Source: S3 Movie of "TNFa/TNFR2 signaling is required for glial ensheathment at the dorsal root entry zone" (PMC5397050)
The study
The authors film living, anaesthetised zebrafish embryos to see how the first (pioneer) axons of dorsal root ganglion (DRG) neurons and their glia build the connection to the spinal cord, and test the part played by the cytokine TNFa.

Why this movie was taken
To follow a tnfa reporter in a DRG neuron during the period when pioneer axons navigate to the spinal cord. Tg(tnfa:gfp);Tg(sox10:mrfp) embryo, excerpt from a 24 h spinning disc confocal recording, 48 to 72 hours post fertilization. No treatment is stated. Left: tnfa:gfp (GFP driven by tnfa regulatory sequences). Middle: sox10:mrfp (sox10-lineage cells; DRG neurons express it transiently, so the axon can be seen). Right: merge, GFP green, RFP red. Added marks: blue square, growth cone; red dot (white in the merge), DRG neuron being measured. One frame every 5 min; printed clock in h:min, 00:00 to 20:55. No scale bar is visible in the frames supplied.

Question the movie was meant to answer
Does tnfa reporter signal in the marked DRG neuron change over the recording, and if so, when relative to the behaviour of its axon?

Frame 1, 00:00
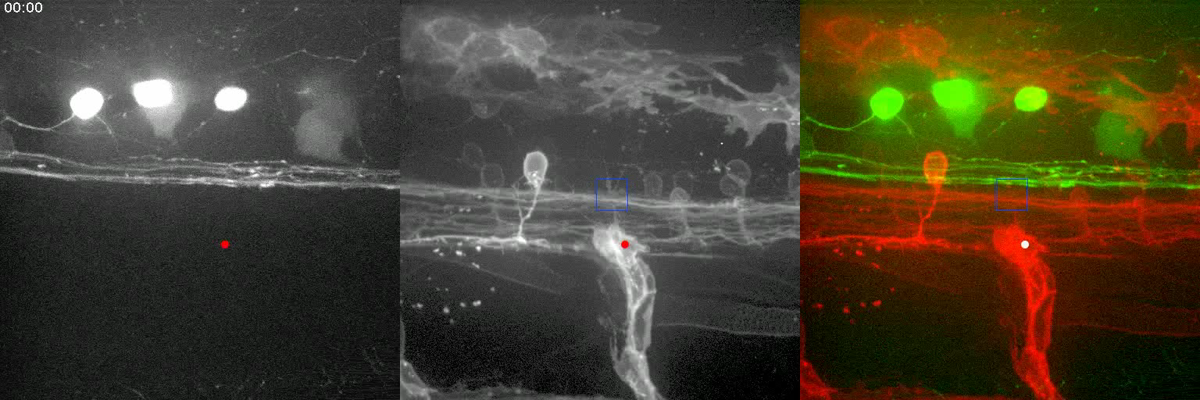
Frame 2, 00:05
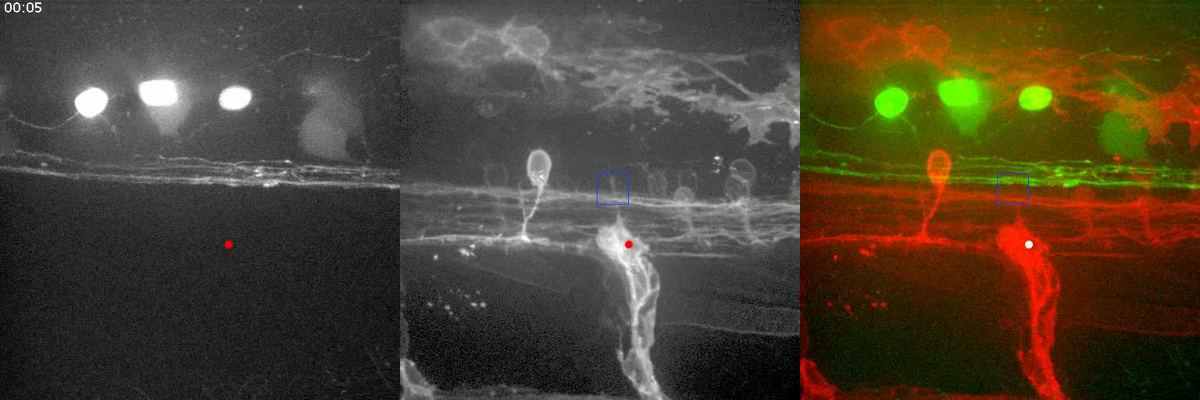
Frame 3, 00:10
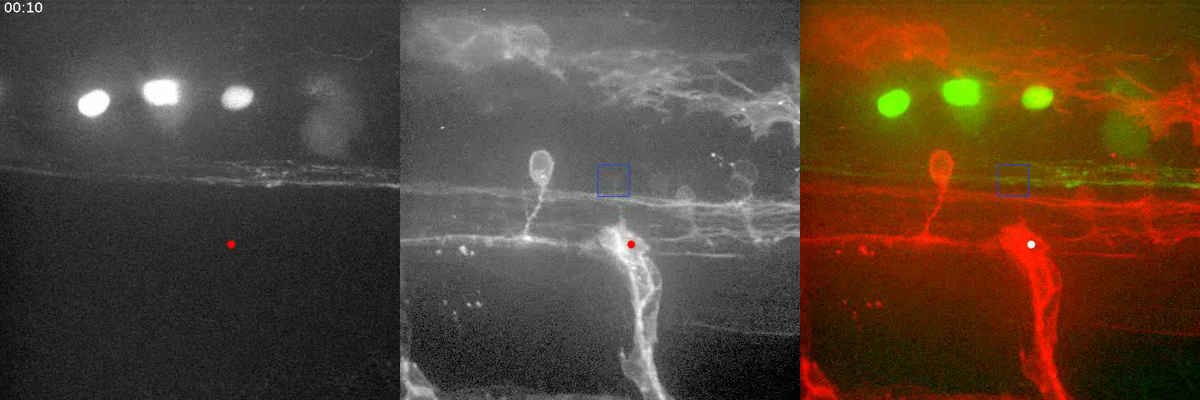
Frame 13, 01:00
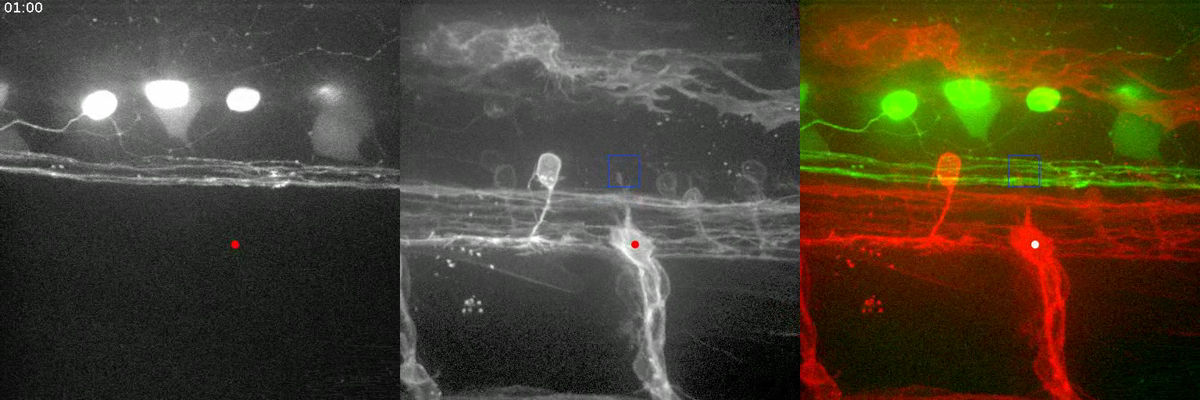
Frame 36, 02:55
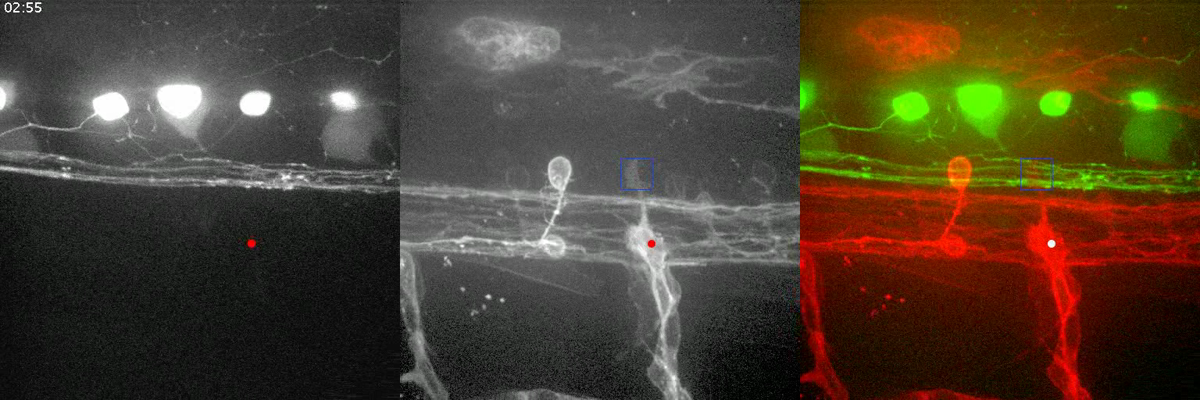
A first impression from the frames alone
Tnfa reporter may mark connected somatosensory neurons in general, not an entry event. Seen: the presumed Rohon-Beard neurons and dorsal fibres are bright from the first frame, and the axons that grow in along the tract at about 10:40 and 13:05 are already bright at their tips. The marked neuron joins this set after branching. Established: Rohon-Beard neurons are sensory neurons whose somata lie inside the cord, so they need no entry from outside. Inference: the reporter may follow sensory maturation or membership in the dorsal tract, with entry as one correlated step. Sustained neuronal tnfa could have a role in sensory wiring that is not inflammatory, or the transgene could be expressed ectopically.

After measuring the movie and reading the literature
Tnfa reporter is bright before any observed entry
In this one fish the tnfa reporter is already bright in three presumed touch neurons that lie inside the spinal cord, so the reporter is not a mark of axon entry alone, although published axon-cutting tests suggest that dorsal root ganglion neurons usually need to enter the cord to switch it on.

What is missing comes first: nothing here proves that the bright dorsal cells are Rohon-Beard neurons, or that they contain tnfa transcript. No RB marker accompanies the reporter, and the paper's FISH shows the ganglion only.

What is seen is simple. In one fish, three of three followed dorsal somata are saturated in frame 1, and the dorsal row stays at saturation in 22 of 22 sampled frames. The dorsal tract is green from the start. One axon arrives from the left at about noon on the movie clock with a bright tip, at 10 of 11 measured positions. The front near 10:40 is dimmer. A lower tract bundle is level for 21 h while the marked ganglion cell rises from near zero to over 200, so gain is not the cause. Late in the film the saturated area falls in two of the three dorsal somata; fading, focus and real decline are not separated.

The cells resemble Rohon-Beard neurons in place and shape, as in two of two ngn1 movies, and are green but not sox10-red.

One part of the observation is wrong. The marked neuron's GFP is detected at 05:35, before branches are seen at 06:25-06:45 and after the growth cone reaches the dorsal level by 02:25. A second neuron in the same ganglion is detected 40-80 min earlier at low thresholds, but the lead vanishes higher up. This is one ganglion, and the owner of the followed axon is unknown.

Is entry only a correlate? The movie cannot say. The paper ran the reader's refuter: pre-entry axotomy leaves 20% GFP+ (n=5), while post-entry or peripheral axotomy does not have that effect. A later paper lowers the count with SU6656 and raises it with paclitaxel. Against strict dependence, about half of SU6656-treated pioneer neurons still express, and axotomy may delay maturation.

The best reading is two-part: in two DRG neurons here, and in published DRG samples, onset goes with entry; in three presumed Rohon-Beard cells the reporter is on with no entry step. The label 'DRG neurons post entry' is therefore incomplete for this fish. Neuronal expression of a tnfa reporter in brain and DRG is already published, so what is left as new is small. Decisive tests are tnfa FISH in identified Rohon-Beard cells, and cell-by-cell scoring of entry against reporter.

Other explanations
1. General somatosensory maturation clock, entry only a correlate (about 20%). FOR: three cells that need no entry are bright; two neurons of one ganglion are first detected 40-80 min apart at low thresholds; residual expression after blocked entry. AGAINST: large fall after pre-entry but not peripheral axotomy; paclitaxel, described as causing premature entry, raises GFP+ DRG to 15.5 per fish against 9.83 at 56 hpf.
2. Ectopic BAC expression in the dorsal cells without endogenous tnfa (about 20%, not excluded). FOR: no transcript test in them was found. AGAINST, indirectly: DRG FISH agrees with the reporter; the reporter is seen in brain regions and DRG neurons by another group and lost in mecp2 nulls, which they link to promoter sequence rather than insertion site.
3. Display scaling or bleed-through as the cause of the bright dorsal cells: rejected. They are green and not red, and a tract bundle is stable while the DRG rises.
4. Dorsal somata are another dorsal spinal neuron (about 10%, can overlap the above): no marker here.
5. 'All somatosensory neurons': not shown. Cells were counted in one field only, and the ngn1 row in S1 looks more crowded at a different scale and depth, so the reporter may mark a subset.

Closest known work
Nearest: PMC5397050 (opened), same movie: entry-linked DRG expression with axotomy; dorsal tract fibres visible in Fig 3; RB cells not named. Left as new: only the explicit statement that three presumed RB somata are bright from frame 1, and a 40-80 min difference in first detection within one ganglion.
PMC5769600 (opened, passages; figure not viewed): tnfa reporter in brain regions, gut and DRG neurons at 3 dpf, lost in mecp2 nulls. Same: neuronal expression not tied to entry. Differs: RB cells not named in the passages.
PMC6362287 (opened, passages): same reporter as a readout of DRG entry; SU6656 lowers and paclitaxel raises GFP+ DRG; no RB passage returned.
PMC9207214 (opened, passages): the dorsal longitudinal fasciculus contains RB and DRG axons, and RB neurons lack sox10, which fits green-not-red dorsal cells. No tnfa expression data in the passages.
PMC4521581 (opened, passages): a tnfa:eGFP-F reporter; low pharynx signal at 3 dpf; no neuronal expression in the passages.
PMC6563146 and PMC5303278 (abstracts only): TNF reverse signalling in developing sympathetic axons, so a non-inflammatory role is already an established idea.

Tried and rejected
Automatic front tracking by difference image failed, because it jumped to motion elsewhere; replaced by positions read from the kymograph. Identity of the arriving bright axon with the red branched cell was rejected: the red cell stops and the green tip goes on. Gain as the cause of the DRG rise was rejected by the flat lower bundle. Dorsal soma brightness could not be quantified because of saturation. Whether the ventral or the marked neuron owns the followed axon could not be settled. Measurements against my reading: the within-ganglion lead is 10 min or less from 30 levels up and reverses at 100; each cell's own noise threshold (frame 44 against 68) exaggerates the lead because the marked cell has the noisier baseline; saturated area declines late in 2 of 3 dorsal somata. Searches found no paper naming RB cells as tnfa+, but they match titles and abstracts only.

